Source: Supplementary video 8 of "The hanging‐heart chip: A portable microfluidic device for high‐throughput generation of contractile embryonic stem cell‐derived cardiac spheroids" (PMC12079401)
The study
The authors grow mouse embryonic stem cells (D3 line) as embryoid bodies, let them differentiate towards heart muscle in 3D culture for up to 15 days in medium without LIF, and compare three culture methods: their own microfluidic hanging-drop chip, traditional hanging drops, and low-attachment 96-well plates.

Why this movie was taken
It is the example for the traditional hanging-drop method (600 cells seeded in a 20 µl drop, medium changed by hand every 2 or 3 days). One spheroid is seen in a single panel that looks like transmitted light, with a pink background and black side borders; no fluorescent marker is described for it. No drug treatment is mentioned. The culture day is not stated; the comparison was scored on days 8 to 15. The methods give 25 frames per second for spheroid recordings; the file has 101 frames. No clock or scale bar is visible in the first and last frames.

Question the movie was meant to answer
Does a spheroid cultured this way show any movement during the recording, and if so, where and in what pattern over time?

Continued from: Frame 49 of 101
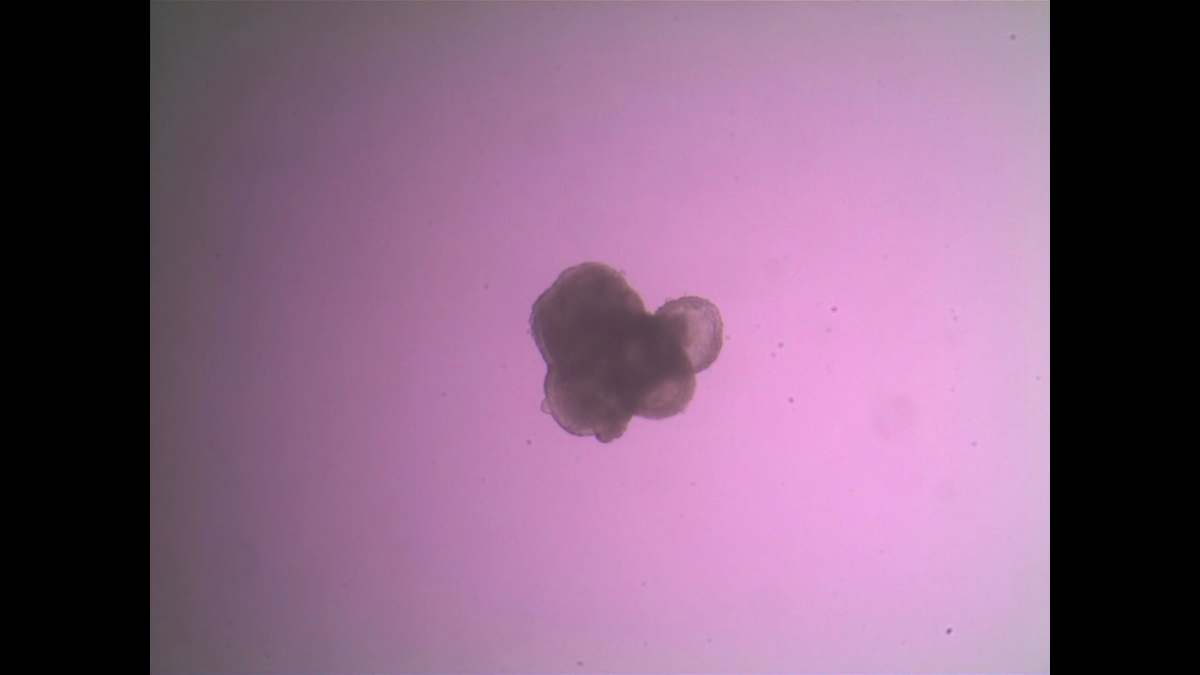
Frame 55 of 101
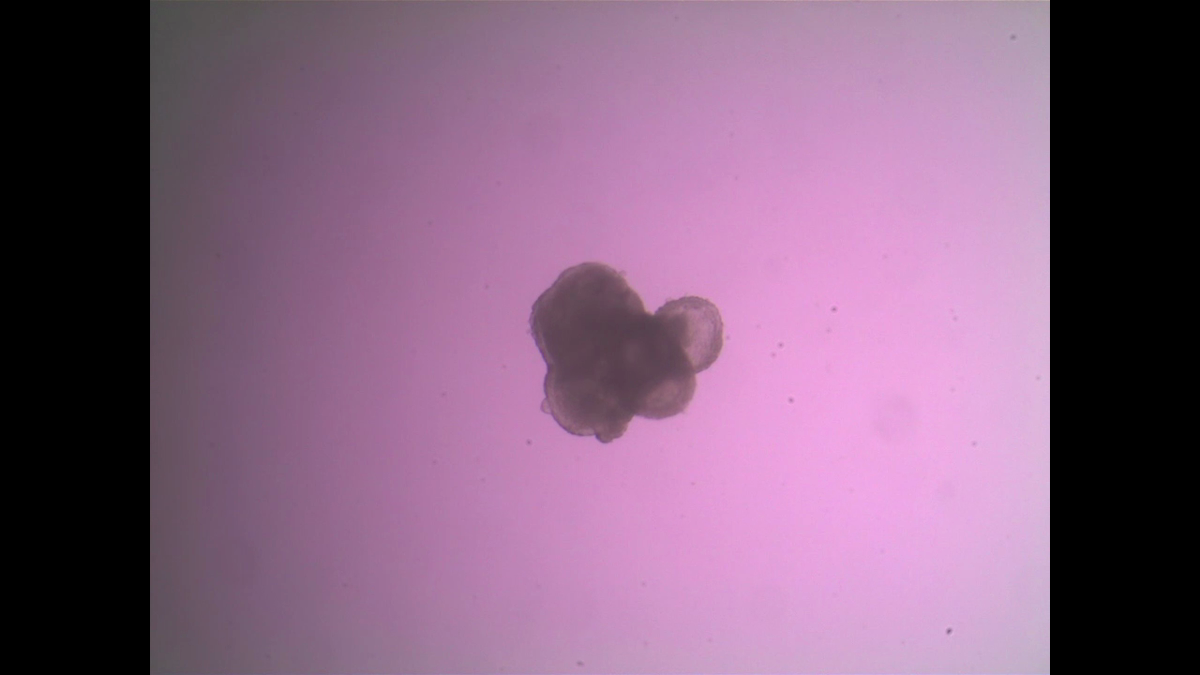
The embryoid body completes most of its relaxation over these 240 ms or so. The waist regains about another 0.2%, which brings it back to roughly the width it had when the recording began, and the ends of the large and lower lobes have largely settled back.

The return to the original width shows that the body has an elastic resting shape and that the contraction left no measurable lasting change. The passive parts, including the cyst-like clear lobe and the thick tissue of the core, probably supply that restoring force. The cycle from first tightening to full opening has taken close to two seconds, slow for cardiac muscle at body temperature.

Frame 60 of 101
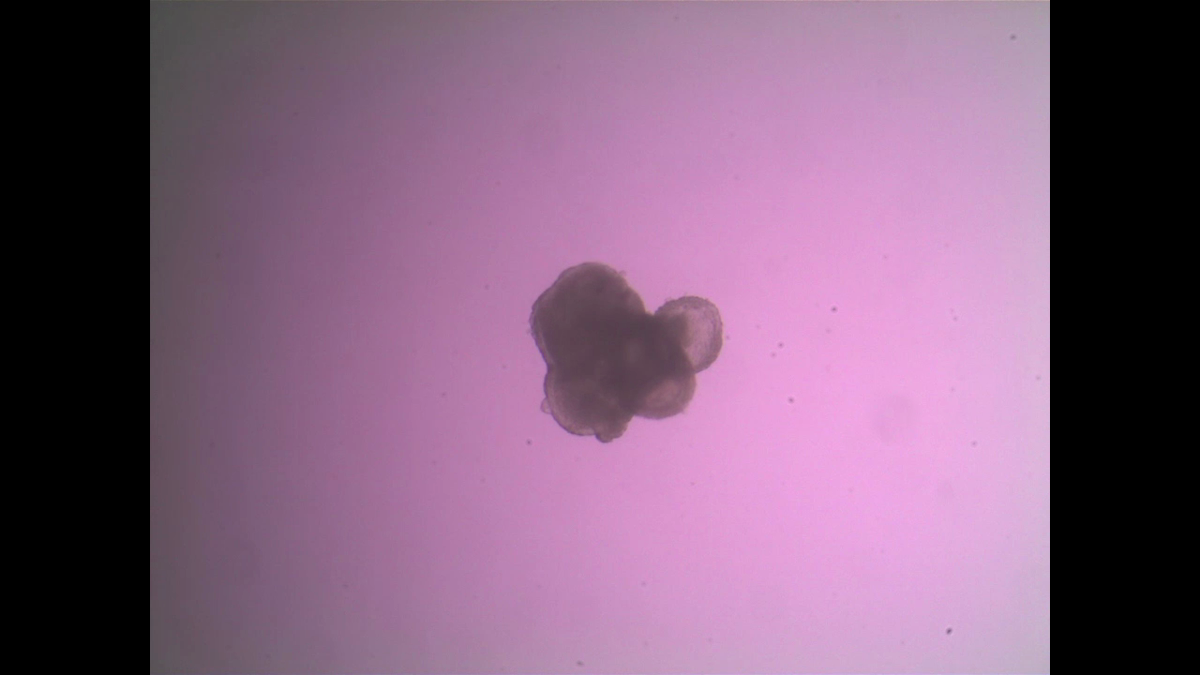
The embryoid body pauses at its relaxed shape. Over these 200 ms or so the waist barely changes; only the free end of the lower lobe sinks back a little further. This is the mechanical equivalent of diastole: whatever shortened the waist has let go, and nothing is yet pulling again.

The earlier cycle moved several lobes together: the cleft and the paler lobe drew inward while the ends of the large and lower lobes went out. One contractile region acting across the dense core explains that more simply than a separate beating focus in each lobe. Gap-junction coupling could unite such a region, but mechanical linkage alone would also move the passive lobes.

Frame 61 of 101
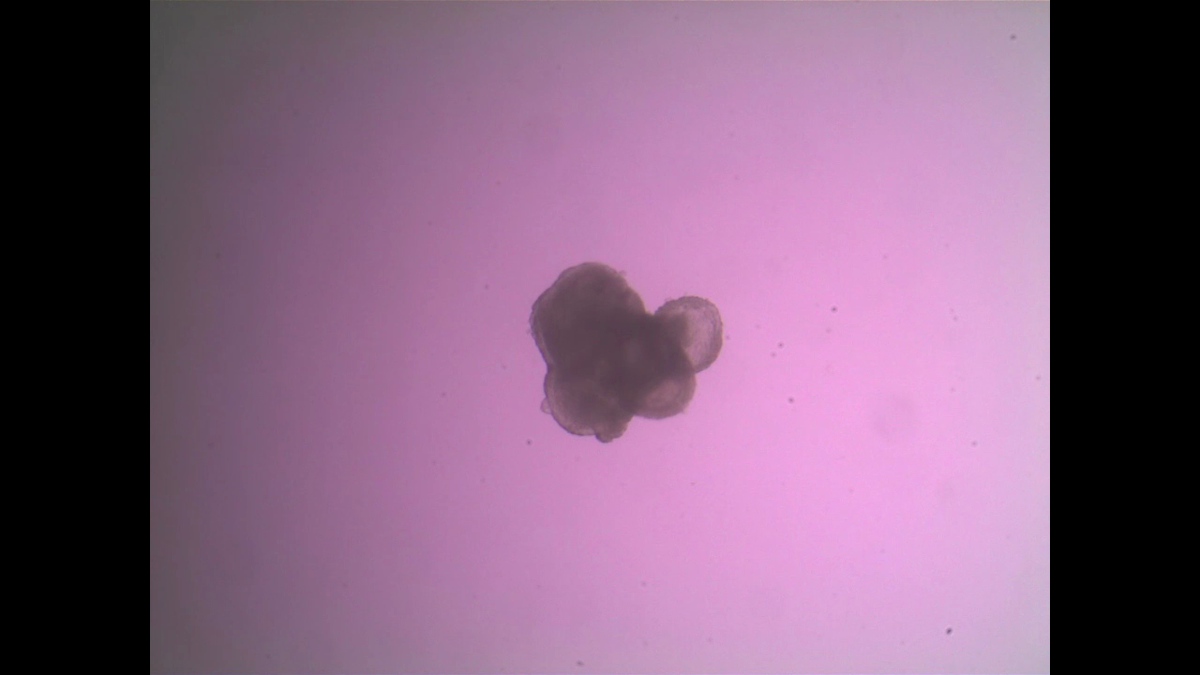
The embryoid body stays at its relaxed shape over this single 40 ms step: the waist, the paler lobe and the ends of the large and lower lobes do not measurably move. A pause is expected between contractions while the membrane of any pacemaker cells drifts back toward threshold, but a step this short would also hide the first moments of calcium rise, before sarcomeres shorten.

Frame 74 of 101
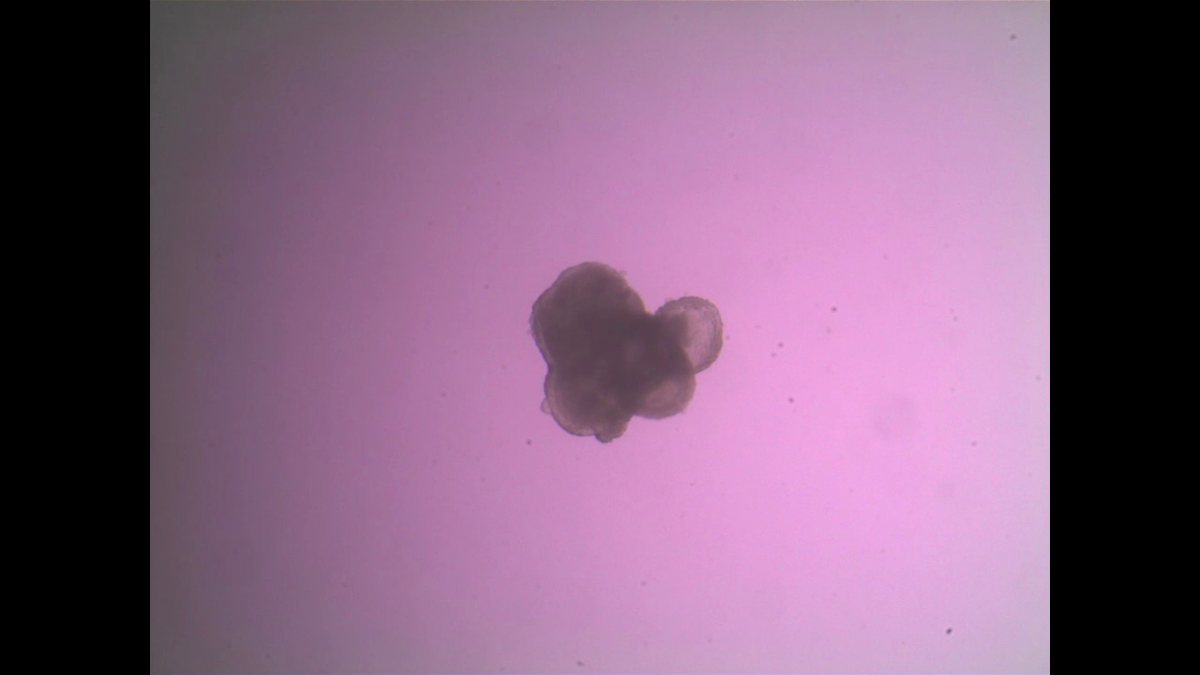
The embryoid body starts a second contraction. During these 520 ms or so the cleft between the large opaque lobe and the lower lobe draws inward again, gently at first and faster toward the end, and the waist narrows by about 0.6%. The paler lobe comes in from the opposite flank, the ends of the large and lower lobes begin to move out, and the upper wall of the clear lobe dips.

The same parts move in the same directions as before, so the same tissue is probably pulling again. Repetition makes a pacemaker-driven rhythm more likely than a chance sway of the drop. The slow acceleration would fit cells recruited one after another, as excitation spreads through weak coupling, or calcium that climbs slowly in immature cardiomyocytes.

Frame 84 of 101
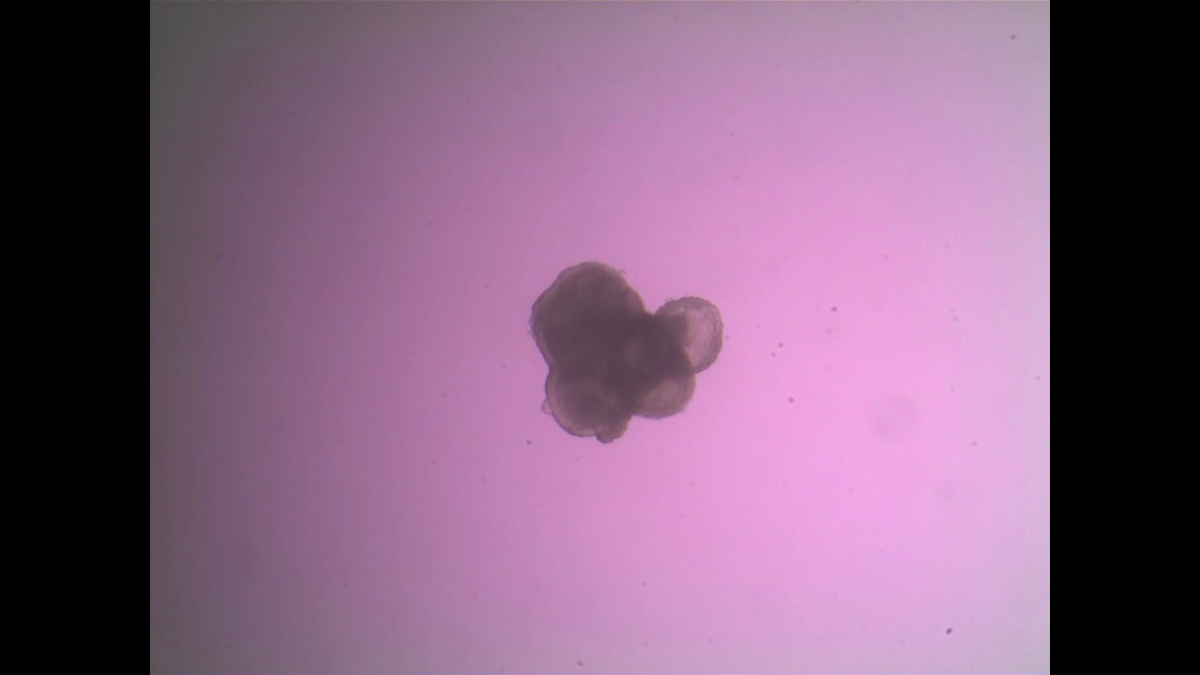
The second contraction reaches almost its full strength over these 400 ms or so, and it is stronger than the first: the waist narrows by nearly another 1%, to about 1.6% below its relaxed width. The cleft between the large opaque lobe and the lower lobe is pulled in furthest, the paler lobe and the top of the clear lobe are drawn toward the core, and the ends of the large and lower lobes bulge out.

The larger pull could mean that more cells joined in or that each released more calcium after the longer rest; both are known in cardiac tissue, and the movie cannot tell them apart. Shortening in one direction with lengthening across it again favours tissue contracting over a body that tilts or drifts.

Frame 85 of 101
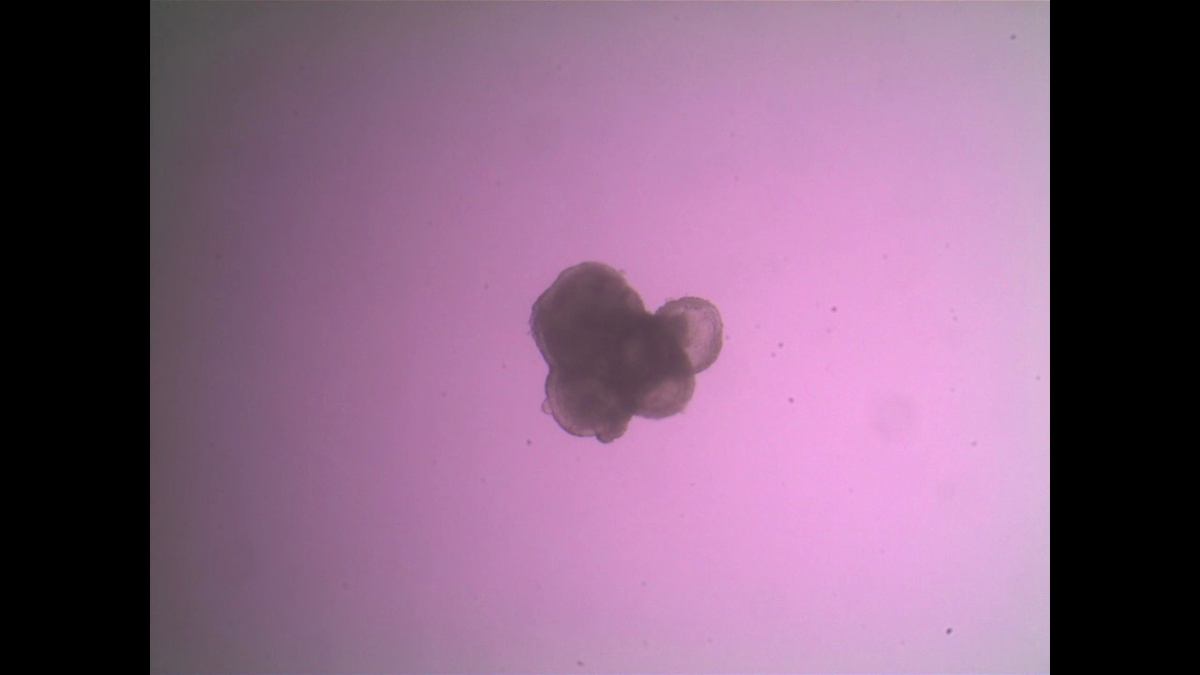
The embryoid body stays contracted over this single 40 ms step, with the waist close to its narrowest and the ends of the large and lower lobes still pushed out. Shortening has nearly stopped, so force from the pulling cells and resistance from the stretched passive tissue are now about balanced. A plateau like this would need calcium to remain high in cardiomyocytes, or groups of cells to take turns; neither is reported here.

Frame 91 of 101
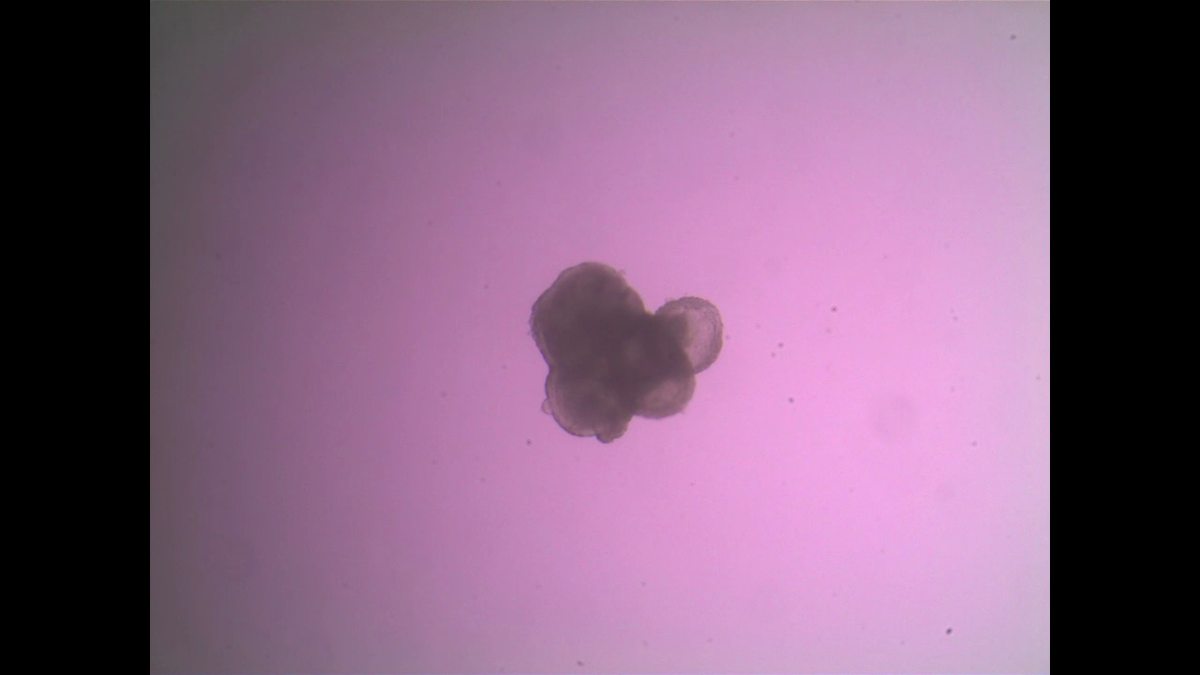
The second contraction peaks and turns into relaxation within these 240 ms or so. The waist is narrowest near the start, about 3.4 s into the recording, and then begins to widen, while the top of the large lobe sinks back early. The cleft lets go last.

The two peaks lie about 2.5 s apart, equal to roughly 24 contractions per minute, if the frame rate is right and the interval is typical. For comparison, the earliest contractions in the mouse embryo's heart run at about 30 per minute and double within hours (PMC5059139). A young, slow pacemaker is therefore plausible, but two peaks are the minimum for naming a rhythm. The slow rise and fall remain unlike a brisk cardiac twitch.

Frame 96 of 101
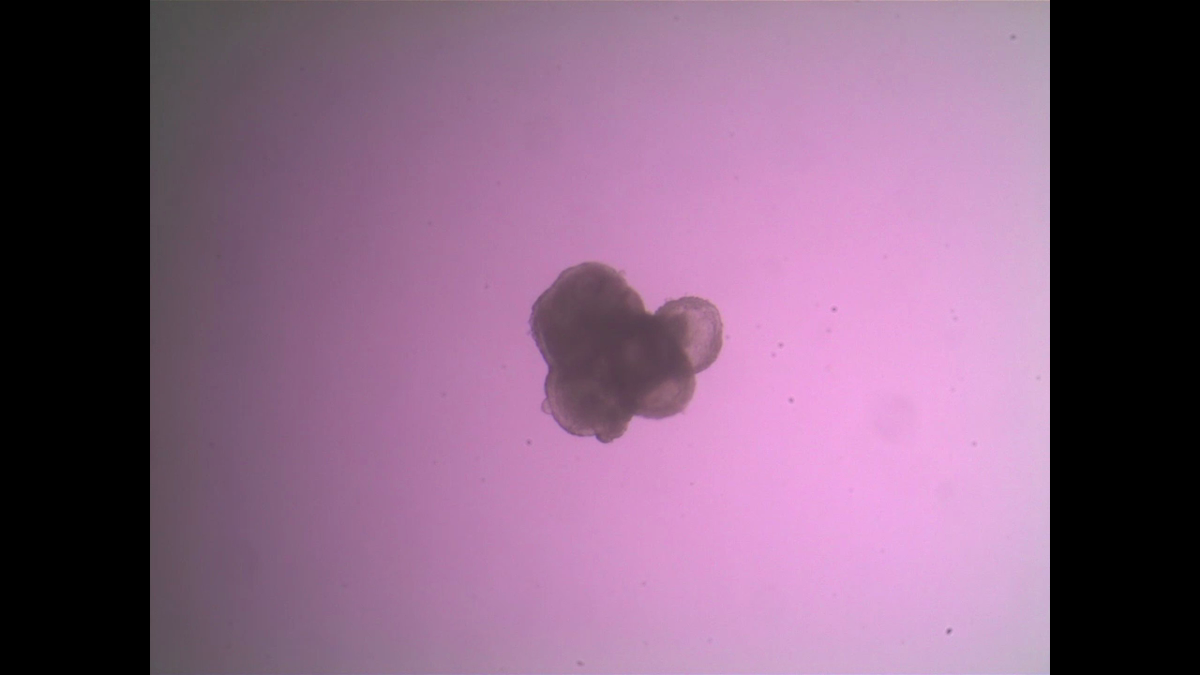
The embryoid body is relaxing again. Over these 200 ms or so the cleft between the large opaque lobe and the lower lobe moves outward, the waist regains about 0.4% of its width, and the end of the lower lobe settles back. The upper wall of the clear lobe lifts.

The release follows the same route as after the first contraction, so the passive tissue again restores the shape once the pull ends. In cardiomyocytes this phase would depend on pumping calcium out of the cytoplasm. The movements are small and confined mainly to the cleft, which makes them easy to miss by eye.

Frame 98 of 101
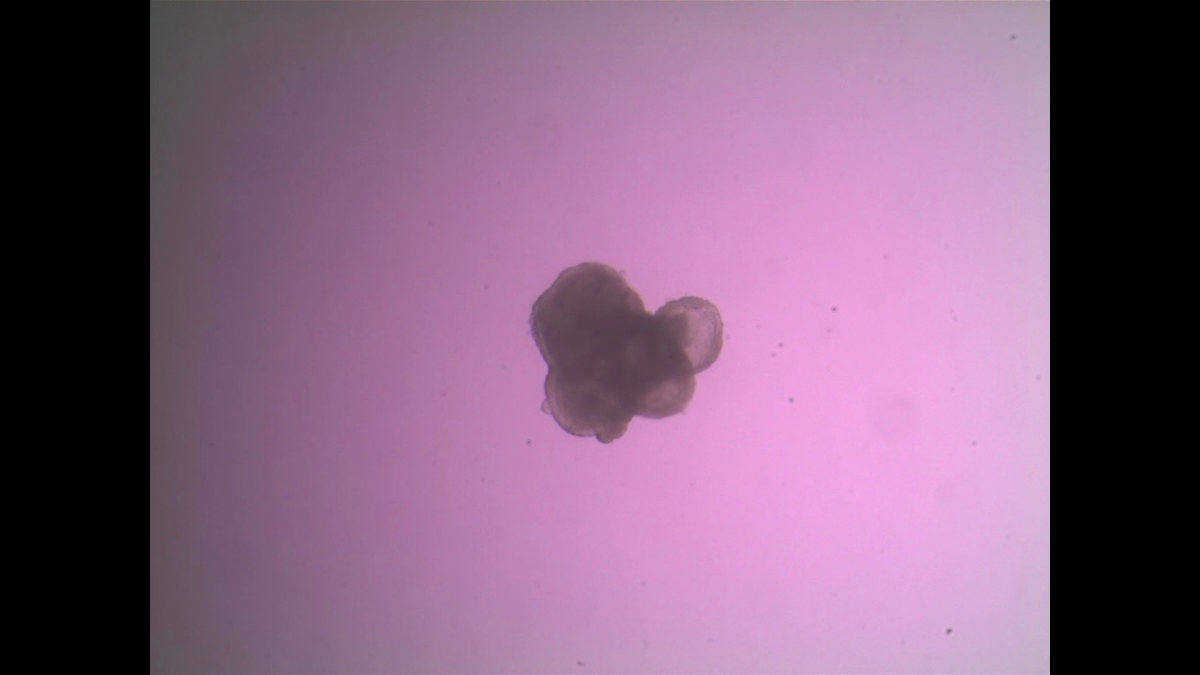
The embryoid body goes on relaxing over these 80 ms or so: the cleft beside the large opaque lobe moves outward a little more and the waist regains about 0.1% of its width. The other lobes change too little to read in so short a step.

The tissue has now contracted and begun to release twice, so it very probably contains working contractile cells. Whether they are cardiomyocytes, and how mature, the movie does not say: no marker is present and the culture day is not stated.

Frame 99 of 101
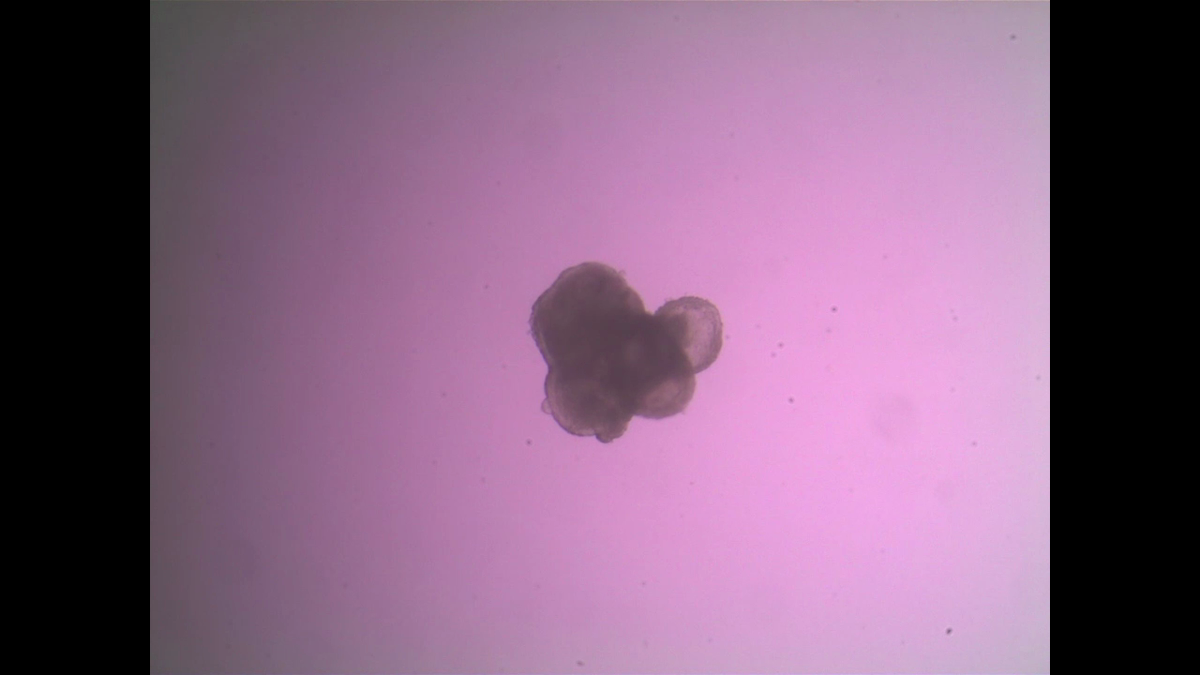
The embryoid body continues its slow relaxation, although this 40 ms step moves the cleft by no more than the uncertainty of following it. No new pull begins. The gentle slope fits passive recoil after the contractile cells have let go, as after the first contraction.

